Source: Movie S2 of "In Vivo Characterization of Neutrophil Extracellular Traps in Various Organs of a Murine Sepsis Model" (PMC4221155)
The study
The authors use intravital multiphoton microscopy in anaesthetised mice to look for neutrophil extracellular traps (NETs; released DNA carrying histones and granule proteins) in several organs during sepsis induced by lipopolysaccharide (LPS), and to examine their relation to platelets, leukocytes and vessel walls.

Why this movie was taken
It is part of the basic description of NETs in postcapillary venules of the exteriorised cecum, about 24 h after intraperitoneal LPS (20 mg/kg). The mouse is CAG-EGFP transgenic, so host cells are green; in the paper's ex vivo images of the same strain, large round green cells are leukocytes and smaller green bodies are platelets. Red is the intravenously injected NET label: SYTOX Orange (cell-impermeable DNA dye, which also stains nuclei of non-viable cells), or Alexa Fluor 594 anti-histone or anti-neutrophil elastase antibody; which one was used here is not stated. Single merged two-colour panel. The printed clock runs from 0 to 20.32 s. Scale bar 20 µm.

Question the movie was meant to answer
Is NET label present in the venule, and if so, what shape does it have, where is it relative to the green cells, and does it change over time?

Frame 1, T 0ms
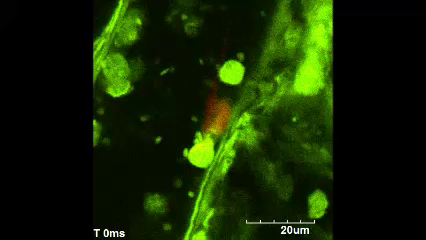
This is a postcapillary venule in the septic cecum, where slow flow and activated endothelium normally let leukocytes roll, arrest and leave the blood. LPS intensifies this recruitment, and in other work activated platelets can push adherent neutrophils to release NETs, webs of DNA, histones and elastase that trap microbes but also promote clotting and endothelial injury. EGFP marks the host cells, outlining thin vessel walls around a dark lumen; plasma is unlabelled, and red cells probably carry too little EGFP to show.

Leukocytes have already gathered along both walls as rounded cells about 7–8 µm across, while bodies of 1–2 µm, probably platelets, lie scattered in the lumen. Several small bodies touch one leukocyte at the wall, suggesting platelet–leukocyte contact. Just beside it, the NET label fills a compact body about 10 µm long, overlapping weak EGFP, and a faint strand runs from it into the lumen past a second round leukocyte. That shape fits a neutrophil spilling a tethered NET, but a dying cell with a permeable membrane could explain the compact part if the label is SYTOX. One frame cannot show adhesion, flow direction or ongoing release; the next 20 seconds test whether the strand stays anchored, moves or grows.

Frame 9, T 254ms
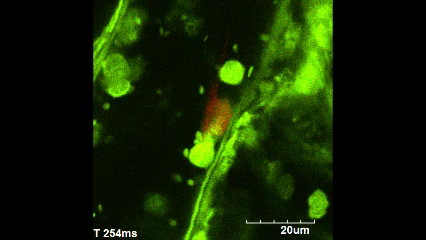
Blood is still moving through this venule past cells that hold their ground. The free small bodies have all been displaced or replaced within a quarter of a second, while the round leukocytes, including one out in the lumen, have barely shifted. Rolling at tens of µm/s would have carried them several µm, so they are probably arrested or creeping very slowly; the one in the lumen may be held above or below this plane, or by the strand beside it. Some free bodies now appear as slim rods about 3 µm long, fitting disc-shaped platelets turned edge-on, while those on the wall leukocyte stay in place, which strengthens the case for platelet adhesion.

The NET-labelled body and its strand also persist, so the material is tethered. Tentative matches of platelets near the wall suggest flow toward the strand's free end, as expected for a filament drawn downstream. The strand's base looks about 15% brighter, but EGFP in the NET-labelled body rises by the same fraction because the first image is more heavily compressed, so this is not new release.

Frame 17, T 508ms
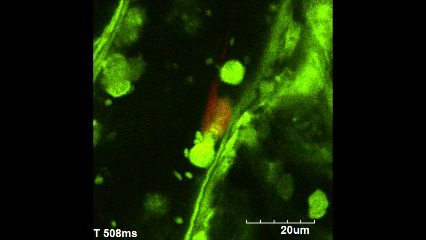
Blood keeps flowing slowly past the anchored cells, probably fastest away from the walls. The best platelet matches all lie toward the strand's free end: bodies beside the walls advance about 1–2 µm in 254 ms, or 5–9 µm/s, while candidates farther out moved 8–9 µm, or over 30 µm/s. The fast matches are uncertain, because neighbouring platelets look alike. The round leukocyte in the lumen and the platelet-bearing wall leukocyte stay put, so both are probably held firmly.

The NET-labelled strand now separates more clearly from the compact body, and I would refine the first note: it runs along the body's luminal side, with its base near the platelets on the wall leukocyte, so the body may not be its only anchor. Its alignment with the likely flow suggests drag holds it taut. The body's weak EGFP would fit cytoplasm leaking from a ruptured cell, but that is a guess. Neither structure lengthens, so the frames show persistence, not fresh release.

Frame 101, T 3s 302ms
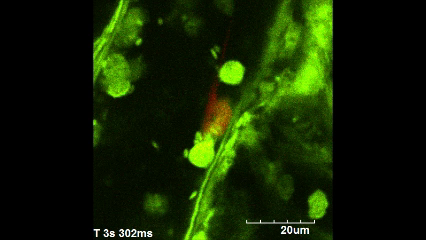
Plasma keeps drifting through the venule while the adherent cells act as fixed obstacles. A probable platelet that can be followed along the wall for about 2 s runs toward the strand's free end, mostly at 6–9 µm/s, then slows to about 5 µm/s as it bends into the lumen ahead of the platelet-bearing leukocyte; a second follows the same wall path at about 8 µm/s. This supports the earlier flow direction and shows how one arrested cell diverts the slow stream beside the endothelium. That leukocyte and the one in the lumen shift less than about 0.5 µm, which makes ordinary rolling unlikely and fits firm arrest or tethering.

The NET-labelled body and strand also hold their places, and the strand's faint tip varies no more than its flicker. Two platelets beside the distal strand slow from about 15 to 8 µm/s and keep moving. A fainter, platelet-sized knob does stay there: it lies just luminal to the strand, out of focus, and a short EGFP-positive projection seems to link it across the filament to the lumen leukocyte. It could be part of that cell, or a platelet held between cell and NET. Neither further NET release nor breakdown is evident.

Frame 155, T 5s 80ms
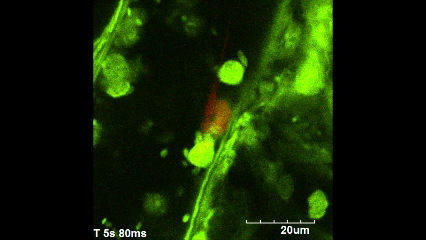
The arrested leukocyte at the wall lies in the path of a slow stream of platelets, giving them repeated chances to attach. One probable platelet follows the endothelium at about 7 µm/s and reaches the leukocyte's upstream face after just over a second. Others, probably slightly farther from the wall, follow at up to about 20 µm/s. By 5.1 s at least two small bodies sit beside that face, but whether they have bound or are only passing is not yet clear.

A tumbling rod in the lumen covers about 7–10 µm between successive views (roughly 26–40 µm/s), strengthening the earlier uncertain estimate of fast flow away from the walls. By contrast, a pair beside the distal strand initially advances at only about 5–10 µm/s, then moves on. The lumen leukocyte's wake, a different depth or brief contact with the NET could explain that delay. The NET-labelled body and strand stay anchored without lasting change, so passing platelets have neither dislodged them nor visibly accumulated on the filament.

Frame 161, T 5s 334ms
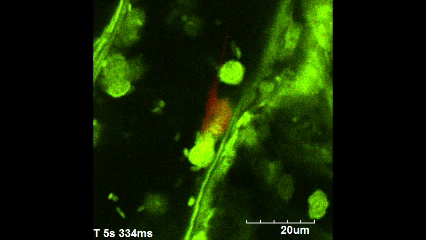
Platelets keep streaming past the arrested cells, slowing or stopping only next to them. Out in the lumen, two small bodies that were side by side at 5.08 s have probably advanced together about 8 µm (roughly 30 µm/s) in the same arrangement, so they may be a small aggregate or just neighbours in the same flow. The body next to the endothelium moves about 5 µm, near 20 µm/s, so it is not adhering there.

At the platelet-bearing leukocyte's upstream face, the two recent arrivals part ways: one has faded or slipped past, while the other shifts less than 1 µm and now lies flush against the cell, fitting capture, although one interval cannot prove a bond. A rod just downstream of the lumen leukocyte probably drifts only about 2 µm, which favours the slow-wake explanation over sticking to the NET. The NET-labelled body and strand show no lasting change.

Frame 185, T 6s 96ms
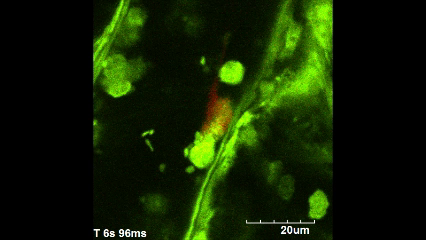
Arrested leukocytes keep slowing the platelets that pass close to them, but contact need not become capture. The platelet lying flush against the wall leukocyte's upstream face is lost from view within 254 ms, so my suggestion of capture was premature. The next one follows the endothelium at about 16, then 13, then 8 µm/s and now reaches that same face; the slowing fits stagnating flow ahead of an obstacle, without needing a bond. The small body on the cell's luminal side stays put throughout, so it remains the better case for adhesion.

Out in the lumen, a bent pair and a neighbouring rod travel together at about 28 µm/s. The pair stays joined as it tumbles, suggesting a small platelet aggregate. Another platelet passes the NET-labelled strand at about 30 µm/s, whereas the one behind the lumen leukocyte probably drifts only 3–5 µm and now overlaps the strand's faint tip. Brief NET contact is possible again, though the slow wake still explains it. The NET-labelled material shows no lasting change.

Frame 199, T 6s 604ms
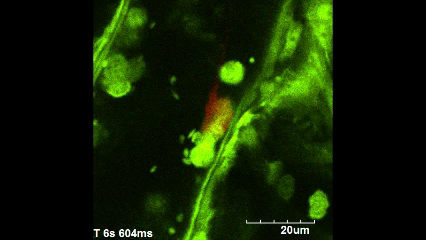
The adherent leukocyte continues to hold or delay platelets, and small bodies now crowd its luminal side next to the NET base. The one at its upstream face slides around toward the lumen, slowing from about 7 to 3 µm/s, while the longer-held body beside it stays put. Another appears farther along and moves about 2 µm to the cluster at the strand's base. This fits weak, renewable contacts or slow flow hugging the cell.

The tissue is also shifting in depth: the lumen leukocyte's cross-section has shrunk by about a tenth since 5.1 s, so some of the crowd may be bodies already held at another level. EGFP over the NET-labelled body has brightened by about a third while the label itself hardly changes, so the two signals probably lie partly at different depths. That weakens the idea that this EGFP is cytoplasm left in the labelled body.

The platelet that overlapped the strand's tip is gone within 254 ms, arguing against stable capture there, although it may have left focus. Farther out, the pair and rod travel at about 30–35 µm/s and drift slightly apart, so the rod is probably a separate platelet. The NET-labelled body and strand remain anchored without clear growth or loss.

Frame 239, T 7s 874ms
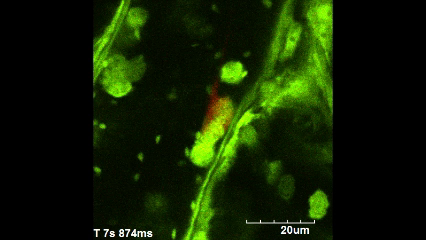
Platelets leave the crowd at the NET base and slide along the luminal edge of the strand, so most of that gathering was delayed traffic rather than stable adhesion. Two can be tentatively followed downstream. The leader covers the strand at about 12–24 µm/s, while the second starts at only 8–9 µm/s and quickens to about 17 µm/s as it moves away from the leukocyte. Neither stops. The slow start fits sheltered flow beside the cells, although brief, weak contacts with DNA or histones cannot be excluded.

One small body stays at the strand's base, and another remains on the wall leukocyte's luminal side, so these are still the best candidates for adhesion. A new one has stayed beside a leukocyte at the opposite wall for about 0.75 s. Beyond the strand, a dim body drifts against a blurred, stationary cell in the lumen by 6.9 s, slowing from about 10 to 4 µm/s, and has held there for a second. Neither site shows NET label, which suggests that platelet retention does not require it. Another platelet now touches the lumen leukocyte, but may only be passing. The NET-labelled body and strand remain anchored, with no change beyond flicker.

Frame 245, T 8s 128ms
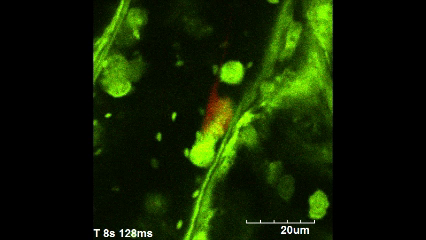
Blood flow in the venule is sheared: platelets in the open lumen outrun those near either wall, while a few stay parked on arrested leukocytes. Three small bodies strung out in mid-lumen probably advance together at about 26–32 µm/s. Two beside the endothelium, upstream of the platelet-bearing leukocyte, make only about 12–14 µm/s, as does one near the opposite wall. This profile, from tentative matches, fits drag at the vessel wall without any need for sticking.

The body touching the lumen leukocyte has probably come away and moved about 3 µm downstream, so that contact was passing. The leader of the pair leaving the NET base has likely reached the distal strand at roughly 15 µm/s and now overlaps it; the follower has sped up to about 24 µm/s, which again argues against firm capture by the filament. The bodies at the strand's base, on the wall leukocyte's luminal side and beside the opposite-wall leukocyte (now about 1 s) all stay. The NET-labelled material remains anchored and unchanged.

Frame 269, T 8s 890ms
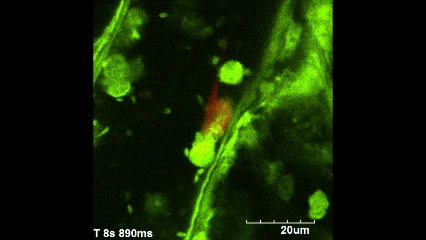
Arrested leukocytes on both walls now act as the same kind of obstacle, stalling platelets closest to the endothelium while those slightly farther out slip by. Upstream of the platelet-bearing leukocyte, two platelets bunch up: the leader slows from about 10 to 6 µm/s, and the follower from 22 to 13 µm/s, closing their gap from roughly 10 to 2 µm. At the opposite wall, one slows from about 10 to 4 µm/s against a leukocyte, while another probably skirts that cell at 22–27 µm/s. No NET label is visible there, so stalling does not require a NET. A mid-lumen pair runs at about 35–39 µm/s.

Beside the strand, the trailing platelet probably slows from about 25 to 10 µm/s as it passes the lumen leukocyte, and at 8.9 s it still lies next to the filament; sheltered flow or weak NET contact would both fit. The long-held bodies on the wall leukocyte and at the strand's base stay put, and the NET-labelled material is unchanged.

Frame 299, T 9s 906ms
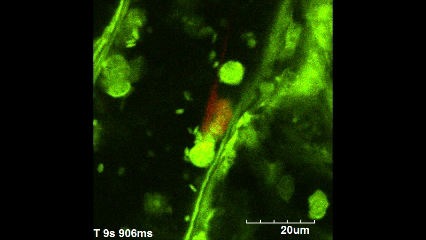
The distal NET strand, next to the lumen leukocyte, now has its best candidate for transient platelet retention. A small body there, probably the platelet that was slowing at 8.9 s, stays within about 0.5 µm for roughly 0.75 s, then lies about 1.5 µm farther downstream as another closes in behind it at about 13 µm/s. Its resting place is within about 1.5 µm of the faint EGFP knob beside the strand. Weak, breakable contact with NET material is therefore only one possibility; contact with that knob or the leukocyte, its sheltered flow or replacement by similar platelets could look the same.

On the platelet-bearing wall leukocyte, one platelet slides around the upstream face at about 6–7 µm/s and reaches the long-held body, which has not moved. Small bodies again gather near the NET base, probably passing traffic. The platelets stalled at the nearer opposite-wall leukocyte are gone from view, so that delay was temporary, but a body that reached its neighbour at about 7.1 s is still there, now almost 3 s later. The NET-labelled body and strand remain anchored, without visible growth or loss.

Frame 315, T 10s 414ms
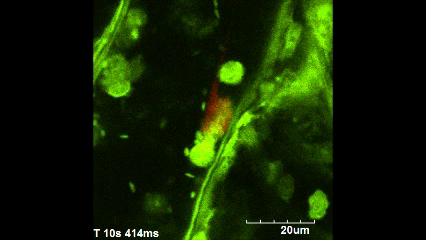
The distal NET strand did not hold its platelets. The candidate for retention beside the lumen leukocyte has moved on, first at about 14 µm/s and then, if correctly matched, at over 30 µm/s. The one behind it crosses the strand's line at about 13 µm/s, then slows to about 8 µm/s while fading from focus, so any NET contact was brief at most.

Two small bodies near the NET base also leave along the strand's luminal edge, probably at about 22–24 and 13–16 µm/s, confirming that they were delayed traffic. Mid-lumen flow remains near 38 µm/s.

Upstream of the wall leukocyte, a rod slows from about 9 to 6 µm/s as it turns across the stream, and another platelet closes in behind it; flow stagnating ahead of the arrested cell would do this without adhesion. The long-held bodies on its luminal side and at the strand's base stay, and the NET-labelled material is unchanged.

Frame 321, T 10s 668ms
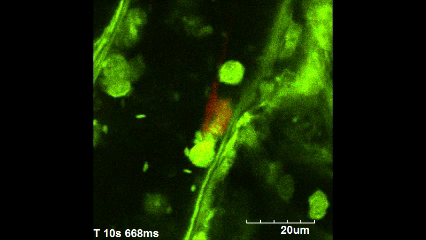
Shear and the arrested leukocyte continue to set platelet speed. The rod upstream of the wall leukocyte advances only about 1.5 µm (6 µm/s), veering toward the lumen while a dark gap of roughly 1–2 µm still separates it from the cell. It is therefore slow before any visible contact, which strengthens the case for diverted, stagnating flow over adhesion. The platelet behind it makes about 8 µm/s and gains on it slightly. Farther into the lumen, two rods cover about 7–8 µm in the same interval (28–31 µm/s), and one swings its long axis through tens of degrees, as expected of a disc tumbling in sheared plasma.

The platelet beside the proximal strand has probably moved on at near 19 µm/s while fading, so it was not captured. The bodies on the leukocyte's luminal side and at the strand's base stay put, and the NET-labelled body and strand show no change beyond flicker.

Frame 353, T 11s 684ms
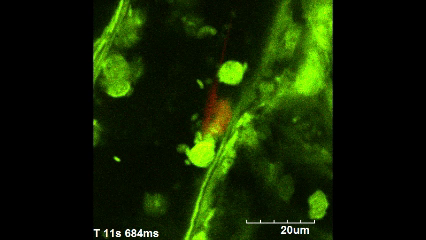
The arrested wall leukocyte again diverts platelets into the lumen, where faster plasma carries most of them off. The rod that was turning ahead of it veers along its luminal side at about 10 µm/s and meets a fainter body there. One of the two then probably leaves at about 19, then 24 µm/s, while the other creeps at 7–8 µm/s beside the long-held platelet, so weak contact or sheltered flow is possible. That long-held platelet changes too: the dark gap between it and the cell disappears by about 11.4 s. It may be spreading onto the leukocyte, or the cell may have pushed out a process beside it. The platelet behind slows from about 10 to 7 µm/s and now touches the upstream face, which earlier notes show need not mean capture. Another, farther out, passes several µm from the NET-labelled strand at about 28–35 µm/s.

A small body now abuts the lumen leukocyte's wall-facing side, but its duration there is unknown. The strand's faint end can be traced about 2 µm farther; a slight sway into focus explains this better than release, as its base and the compact body are unchanged.

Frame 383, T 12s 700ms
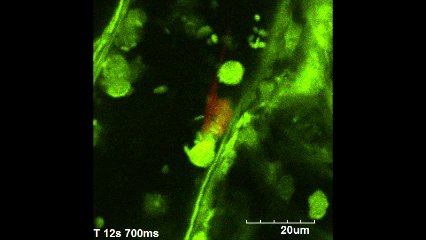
A few platelets slow sharply at specific places while the stream runs on, so this is local rather than a fall in flow: a mid-lumen rod keeps 23–26 µm/s. Beside the proximal NET strand, a small body drifts in, then shifts only about 0.5 µm over the last half second, its inner end near the filament. An earlier platelet probably left nearly the same spot at about 25 µm/s. Weak DNA or histone binding is plausible, but sheltered flow is not excluded.

Two platelets that passed the distal strand converge on the body already held against the blurred cell, the leader slowing from about 27 to 5 µm/s. A cluster of small bodies, perhaps an aggregate, abruptly appears near the wall, probably from another depth.

The body abutting the lumen leukocyte drifts off into its wake, so it was not held. On the wall leukocyte, the upstream platelet slides lumenward at 3–6 µm/s, touches the long-held body and is lost from view by 12.7 s. The long-held body is now a pointed tip continuous with the cell, swung about 2 µm downstream; a platelet spreading on the leukocyte, or a leukocyte process, would look the same. The strand's tip has faded back, supporting sway or focus over release.

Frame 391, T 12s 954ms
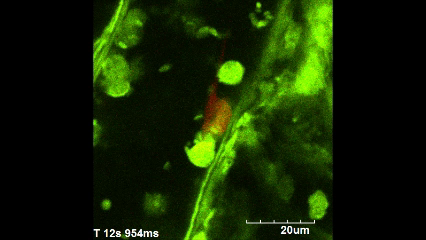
Shear carries a loose platelet aggregate through the venule while single platelets linger beside the arrested cells. The cluster near the wall has moved about 5–6 µm (roughly 23 µm/s), opening into a ring and closing on a body ahead of it. It is therefore travelling, not stuck to endothelium. Its dark centre could hide an unlabelled cell or simply be a gap.

Beside the proximal NET strand, the small rod has shifted only about 0.3 µm and has now stayed roughly 0.75 s, while mid-lumen flow remains near 25 µm/s. This strengthens the case for local retention, though a slit of dark plasma seems to separate it from the label, so sheltered flow still fits. A fainter body, by contrast, slides along the strand at about 11–13 µm/s.

The two platelets past the distal strand now merge in outline with the blurred cell, suggesting contact there. The NET-labelled body and strand stay anchored, without clear growth.

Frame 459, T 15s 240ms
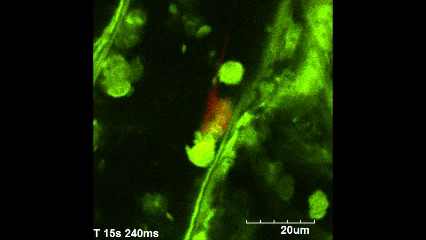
The proximal NET strand probably held one platelet by a weak, reversible tether, then lost it. The small rod beside it stayed within about 1 µm until 14.48 s, roughly 2.3 s in all, while a mid-lumen body passed at 23–32 µm/s. Its outer end swung downstream while its inner end stayed beside the filament, as if hinged there. Sheltered flow alone explains this less well than it did earlier delays, although binding to DNA, histones or an unlabelled strand remains a guess. By 14.73 s the rod had probably come free, advancing about 3.5 µm (14 µm/s) along the strand, then about 5 µm in the next interval, and it is probably the platelet now touching the lumen leukocyte's edge. Fainter bodies slide along the filament at about 10–20 µm/s without stopping.

The two platelets that reached the blurred cell beyond the strand have both gone by 13.5 s. The body that remains there was present before they came and has now stayed over 8 s. No NET label is visible there, so retention does not depend on visible NET. The loose aggregate has left the view. The NET-labelled body and strand remain anchored, without clear growth or loss.

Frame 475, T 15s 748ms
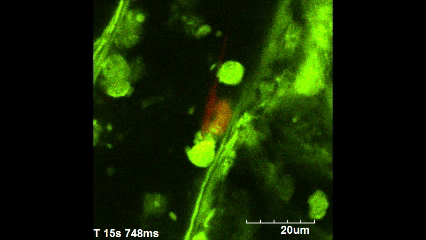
One platelet, probably the one freed from the proximal strand, slows where the strand meets the lumen leukocyte, then moves on. It advances about 1 µm in the first 254 ms (4–5 µm/s), then nearly 3 µm in the next (about 10 µm/s), sliding past the cell's edge. A weak bond to DNA or histones, contact with the leukocyte, or slow flow squeezed beside it would all fit; so brief a delay says less about binding than the earlier 2.3 s hold. A fainter platelet just downstream drifts steadily at 11–13 µm/s alongside the distal strand without stopping.

The body on the blurred cell beyond the strand has now stayed nearly 9 s. The one on the wall leukocyte's luminal side remains as a pointed tip with no gap to the cell. Upstream, another platelet creeps at only about 1 µm/s beside a second blurred cell that has held its place since the start, probably on the vessel wall above or below this plane.

The NET-labelled strand and compact body separate more clearly, but nearby cells change outline too, so a slight focus shift explains this better than NET remodelling.

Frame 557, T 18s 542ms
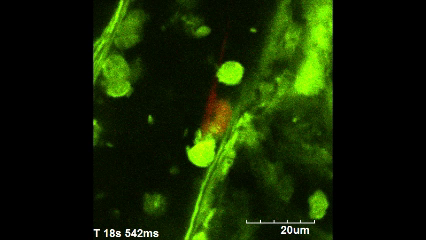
The platelet that left the NET probably finds another partner: it drifts from the lumen leukocyte at about 8–12 µm/s and by 16.8 s meets the body held on the blurred cell, whose outline then becomes rounder and brighter, as if the two had joined. Another platelet passes the NET strand's luminal edge at 23–26 µm/s without slowing, so no capture there is likely. On the lumen leukocyte's wall-facing side, a small body creeps past at about 4–11 µm/s, slow as expected in a narrow, shielded gap.

Upstream of the wall leukocyte, a platelet followed for more than 2 s keeps mostly to 4–7 µm/s, although several µm from the wall in this plane, so slow flow near an unseen surface above or below is likely. Others skirt the opposite-wall leukocyte at 17–23 µm/s.

Lasting retention remains beside cells: the body on the blurred cell has stayed over 11 s, and one near the farthest-upstream opposite-wall cell nearly 3 s. Those once seen on the next opposite-wall leukocyte have gone. The tip on the wall leukocyte persists, continuous with the cell. The NET-labelled body and strand remain anchored after 18.5 s, with no sign of growth, fragmentation or lasting platelet build-up.

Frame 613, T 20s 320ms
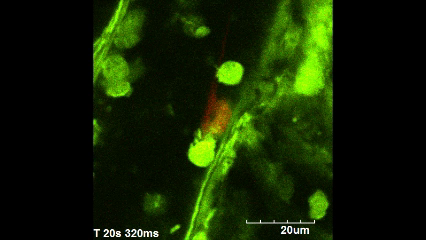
Arrested cells keep shaping a continuing blood stream, and platelets pass the NET without building up on it. One platelet upstream of the wall leukocyte barely drifts at first (about 1–3 µm/s), then moves past its luminal side at 5–6 µm/s and, if correctly matched, speeds up to about 14 µm/s. A gap of about 4 µm separates it from the cell while it is slow, so this was delay without visible contact. Two others run past the NET strand a few µm to its luminal side at about 20–30 µm/s without pausing.

The body on the blurred cell beyond the strand has now stayed over 13 s. The tip on the wall leukocyte folds flat against the cell by about 19.3 s, and the platelet near the opposite-wall cell is lost from view at about 19.5 s. The faint knob beside the distal strand remains, still linked to the lumen leukocyte.

Over 20 s the NET label keeps two parts, a compact wall-side body and a tapering strand drawn downstream past the lumen leukocyte, both anchored and without clear growth or breakage. This fits a NET formed earlier, probably by a neutrophil, but the frames show neither its release nor its source, and durable platelet retention was clearer on cells than on the filament.

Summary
In this septic cecal venule, arrested leukocytes and NET-labelled material sit as fixed obstacles in flowing blood. From 0 s, rounded leukocytes occupy both walls, and another in the lumen shifts only about 0.5 µm in 20 s. A compact NET-labelled body lies by the wall, with a strand reaching past the lumen leukocyte; both persist to 20.32 s.

Small bodies, probably platelets, stream toward the strand's free end at roughly 20–40 µm/s in the lumen. Near the walls and upstream of leukocytes they slow to about 4–15 µm/s, which shear and stagnating flow can explain. Several apparent captures were only delays (5.3–6.1 s, 8.9–10.4 s). A loose aggregate passed at 12.7–12.95 s. One probable platelet lingered beside the proximal strand for about 2.3 s, left by 14.7 s, and probably joined a body held on a blurred cell downstream by 16.8 s. That body stayed from about 6.9 s to the end, over 13 s. One on the wall leukocyte stayed discrete for over 10 s, then became continuous with the cell. Two at the opposite wall lasted over 3 s. Speeds rest on tentative matches.

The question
Partly. NET label is clearly present in every frame (0, 5.33, 8.89, 12.70 and 20.32 s). It forms a wall-side body about 10 µm long, overlapping weak EGFP, and a strand that narrows from about 3 µm to a faint thread, traceable for roughly 33 µm. The base abuts the platelet-bearing wall leukocyte; farther along, the strand passes close beside the lumen leukocyte. Both parts stay anchored, without clear growth, breakage or lasting platelet build-up; changes at the faint tip fit sway or focus, and the tissue visibly shifted in depth at about 5.3–8.5 s. The strand favours a NET, but with the label unstated, the body could be a dying cell. Release, source and true contacts in depth are not shown.

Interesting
1. The lumen leukocyte holds position without visible wall contact in this plane. It and the strand beside it swing about 0.5 µm toward the lumen together while the walls stay still, and a faint EGFP projection crosses the strand to a platelet-sized knob that persists throughout. The NET might therefore be coupled to the cell. But two other blurred cells also hold station in the lumen, one with a similar small drift, so adhesion to the vessel wall above or below is at least as likely. Fast z-stacks would test for wall contact, and DNase during imaging would test whether cutting the strand frees it.

2. Platelets were retained longer on or beside leukocytes than on the visible strand. Leukocyte receptors may bind them more firmly than NET DNA or histones do here; in other work, activated platelets adhere to intravascular neutrophils through P-selectin/PSGL-1 (PMC5116072). I am moderately sure of the pattern, but few platelets were tracked, flow is confounded, and the knob could be a platelet held at the strand. Platelet-specific labelling, P-selectin/PSGL-1 blockade and DNase would compare the bonds.

3. The compact body overlaps EGFP, mainly near its base, while the strand shows little. As the tissue shifted in depth at 6–8 s, this EGFP brightened by about half but the label stayed nearly constant, so the two probably lie partly at different levels. EGFP at the base also has platelet-sized lobes. Another cell or attached platelets beside the label now seem at least as likely as a ruptured neutrophil retaining cytoplasm. Confidence is low. Ly6G labelling, combined DNA, histone and elastase labels, and imaging from before release would separate these.

